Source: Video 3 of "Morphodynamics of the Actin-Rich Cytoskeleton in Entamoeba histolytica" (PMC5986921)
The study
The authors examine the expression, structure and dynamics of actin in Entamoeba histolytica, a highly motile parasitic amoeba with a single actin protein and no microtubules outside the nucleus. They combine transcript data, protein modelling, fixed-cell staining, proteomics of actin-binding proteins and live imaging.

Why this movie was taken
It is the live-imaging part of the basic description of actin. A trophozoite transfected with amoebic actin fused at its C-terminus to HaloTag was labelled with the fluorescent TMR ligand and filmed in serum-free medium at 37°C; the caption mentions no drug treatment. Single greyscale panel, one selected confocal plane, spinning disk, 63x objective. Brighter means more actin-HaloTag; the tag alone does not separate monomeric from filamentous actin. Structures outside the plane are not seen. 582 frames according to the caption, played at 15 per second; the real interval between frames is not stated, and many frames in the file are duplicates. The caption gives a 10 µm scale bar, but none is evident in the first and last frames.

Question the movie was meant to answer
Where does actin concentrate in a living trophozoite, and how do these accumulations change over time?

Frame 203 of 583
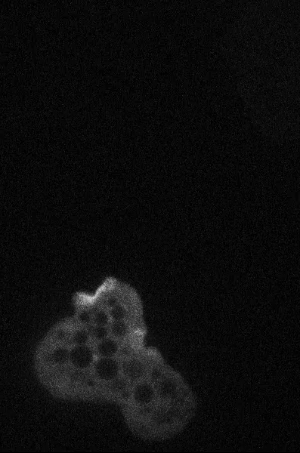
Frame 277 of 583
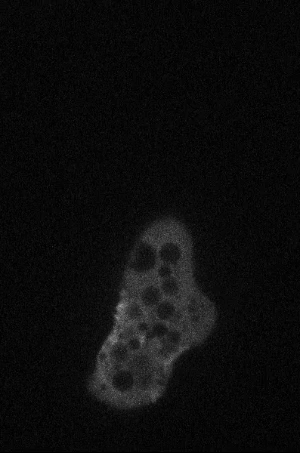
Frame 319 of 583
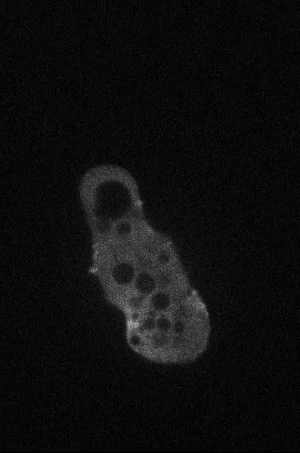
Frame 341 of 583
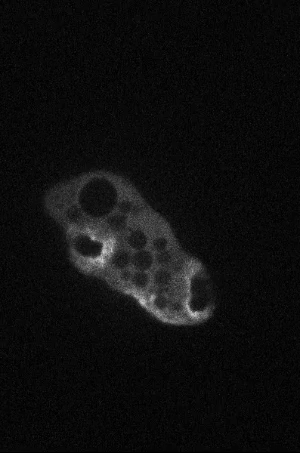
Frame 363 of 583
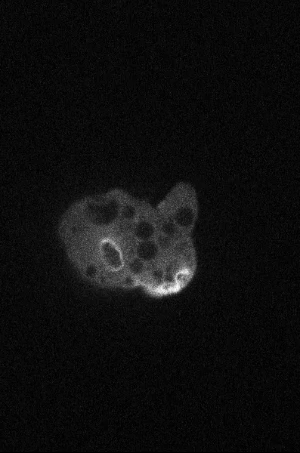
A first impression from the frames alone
Cup mouths appear to be roofed by smooth, actin-poor swellings instead of only by meeting actin lips. Seen: thick actin lines the cup base and one wall. A smooth lobe without a cap then rises over or beside the mouth, the lumen disappears from this plane, and a ringed compartment later lies deeper at that site. At 425 the dense base is an arc inside the cell beneath an evenly labelled swelling. Known: macropinocytic cups are usually described as closing by actin-driven lips, while E. histolytica makes pressure-driven blebs. Inference: a bleb next to the cup could fold over and seal it, so actin would shape the bowl and cortical pressure would supply the lid. One plane cannot show the real closing edge.

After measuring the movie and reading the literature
Bulges without an actin cap bury feeding cups
In one crawling dysentery amoeba, two of seven actin-lined feeding cups were covered within about a second, in the plane filmed, by a smooth bulge with no actin cap, a third filled more slowly, and four looked enclosed behind actin-bearing walls first.

Entamoeba histolytica drinks through actin-lined cups and also makes blebs: pressure-driven bulges that leave their actin cortex behind. Could a bleb supply the lid of a cup? The decisive tests, volumes with a membrane dye and dextran and blebbing blocked, cannot be run here. The one test of order that is possible, in a single plane, goes against the idea in four of seven cups.

Two of seven cups do behave strikingly. At 203-215 and 551-561 a thick actin C deepens around open medium. Between one frame and the next a smooth lobe covers the mouth, adding about 520 pixels of cell and advancing about 15 pixels. Figure 7B implies about one second per frame, so roughly 4-5 micrometres in a second (inference). The lobe has no actin cap: its rim reads like any ordinary edge and no pixel in it exceeds twice cytoplasm. The actin bowl stays where it was. That is what a bleb, or membrane tearing off its scaffold, would give. A third cup fills more slowly.

Several results count against this. The lobe is not actin-poor; its label is at or above cytoplasm level. No roof over a lumen is seen: the dark pocket fills (0.29 to 1.83 and 0.30 to 1.63 times cytoplasm), starting a frame before the lobe, and a ringed vacuole opens about nine frames later near the old bowl centre. At 216 the rest of the cell also changed (correlation 0.96 to 0.88), so a shift of plane is possible there; at 562 it did not. Fast bulges are common in this cell and no significant link with cups was shown. The cited event at 424 is reversed: the lumen is enclosed at 414 and nearly gone at 420, before the lobe. Three other cups are enclosed by actin-bearing walls without one.

The paper prints these moments in Figure 7B (1c, 2c) and calls 1c closure, but the passages read do not mention the lobe. The nearest known result is in Dictyostelium, where cup membrane delaminates abruptly from its actin scaffold at closure, and where blebs favour concave membrane. What is left as new is two cups in one amoeba with a large uncapped lobe over the mouth.

Seen: sudden uncapped lobes at two of seven open mouths, bowl left in place. Inferred: that they are blebs. Untested: that they seal the cup.

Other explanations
1. Actin lips seal first, partly out of plane, and the swelling follows (about 45% as the closing mechanism in the two events; the likely one in the other four). FOR: 414 then 424 is this order; three more cups enclose without a lobe. AGAINST: at 215 and 561 the mouth still looks open in plane.

2. A neighbouring part of the cell or a cup wall moves into the plane (about 30% for 216, 20% for 562). FOR: pocket brightens a frame early; in-plane area rises; at 216 correlation of the rest of the cell drops; the actin then looks like an en-face wall. AGAINST: bowl outline holds (IoU 0.81, 0.84); at 562 the rest of the cell is steady.

3. An ordinary locomotor bleb that coincides with the cup (about 20%). FOR: similar jumps elsewhere, association not significant. AGAINST: two arise right at open mouths.

4. Actin-driven lip growth too fast to see (under 5%): about 4-5 um in 1 s without an actin rim is hard to reconcile with polymerisation (inference).

5. Splice, duplicate frames or saturation (under 5%): not supported by the pixels. Focus change at 216 is covered by rival 2 and is not excluded.

Percentages overlap: rivals 1 and 3 concern order and cause, rival 2 and the best explanation concern what the lobe is.

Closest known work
Nearest opened: PMC7614961 (Dictyostelium cups, light sheet, passages read). Same: membrane abruptly delaminates from a persisting F-actin scaffold at basal closure and near the lip. Differs: actin polymerisation and tension are the proposed cause; no outward lobe burying the mouth in the passages read. Left as new: 2 cups in E. histolytica with a large uncapped lobe over the mouth while the bowl stays.

- PMC7616836 (review, opened): same point; concave cup face tends to detach.
- PMC5532237 (opened): Dictyostelium blebs arise from concave regions; cups not discussed in the passages read.
- PMC3009604 (opened): bleb-associated virus macropinocytosis in endothelial cells, by bleb retraction.
- PMC11560011, PMC9173640, PMC8648123 (opened): E. histolytica cups, actin envelope, EhRho5 and EhGEF2, EhGEF at cups; no bleb closure in the passages read. EhRho1 and blebbing is cited there (Bharadwaj 2017, not opened).
- PMC10217974 (opened): blebbing in E. histolytica motility, citing Maugis 2010 (not opened).
- PMC8355319 (not opened, abstract): macrophage ruffles collide and seal.

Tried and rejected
- 424-433 as bleb sealing: rejected, lumen enclosed in plane from 414.
- Roofing as a general rule: rejected, 4 of 7 against.
- 'Actin-poor' swelling: rejected, label at or above cytoplasm level; 'uncapped' holds.
- 'Rest of the cell unchanged' at 216: withdrawn, correlation fell from 0.96 to 0.88 and 0.84; it holds only at 562.
- Association of fast expansions with cups: 83 listed expansions, two clear cup cases at the 87th and 95th percentile; not significant.
- Exact duplicate frames: not found in the decoded file, noise correlation up to 0.24.
- First pocket measurement crashed, redone. Its automatic ring finder missed the ring at 571-583, visible by eye, so its blanks are not used.

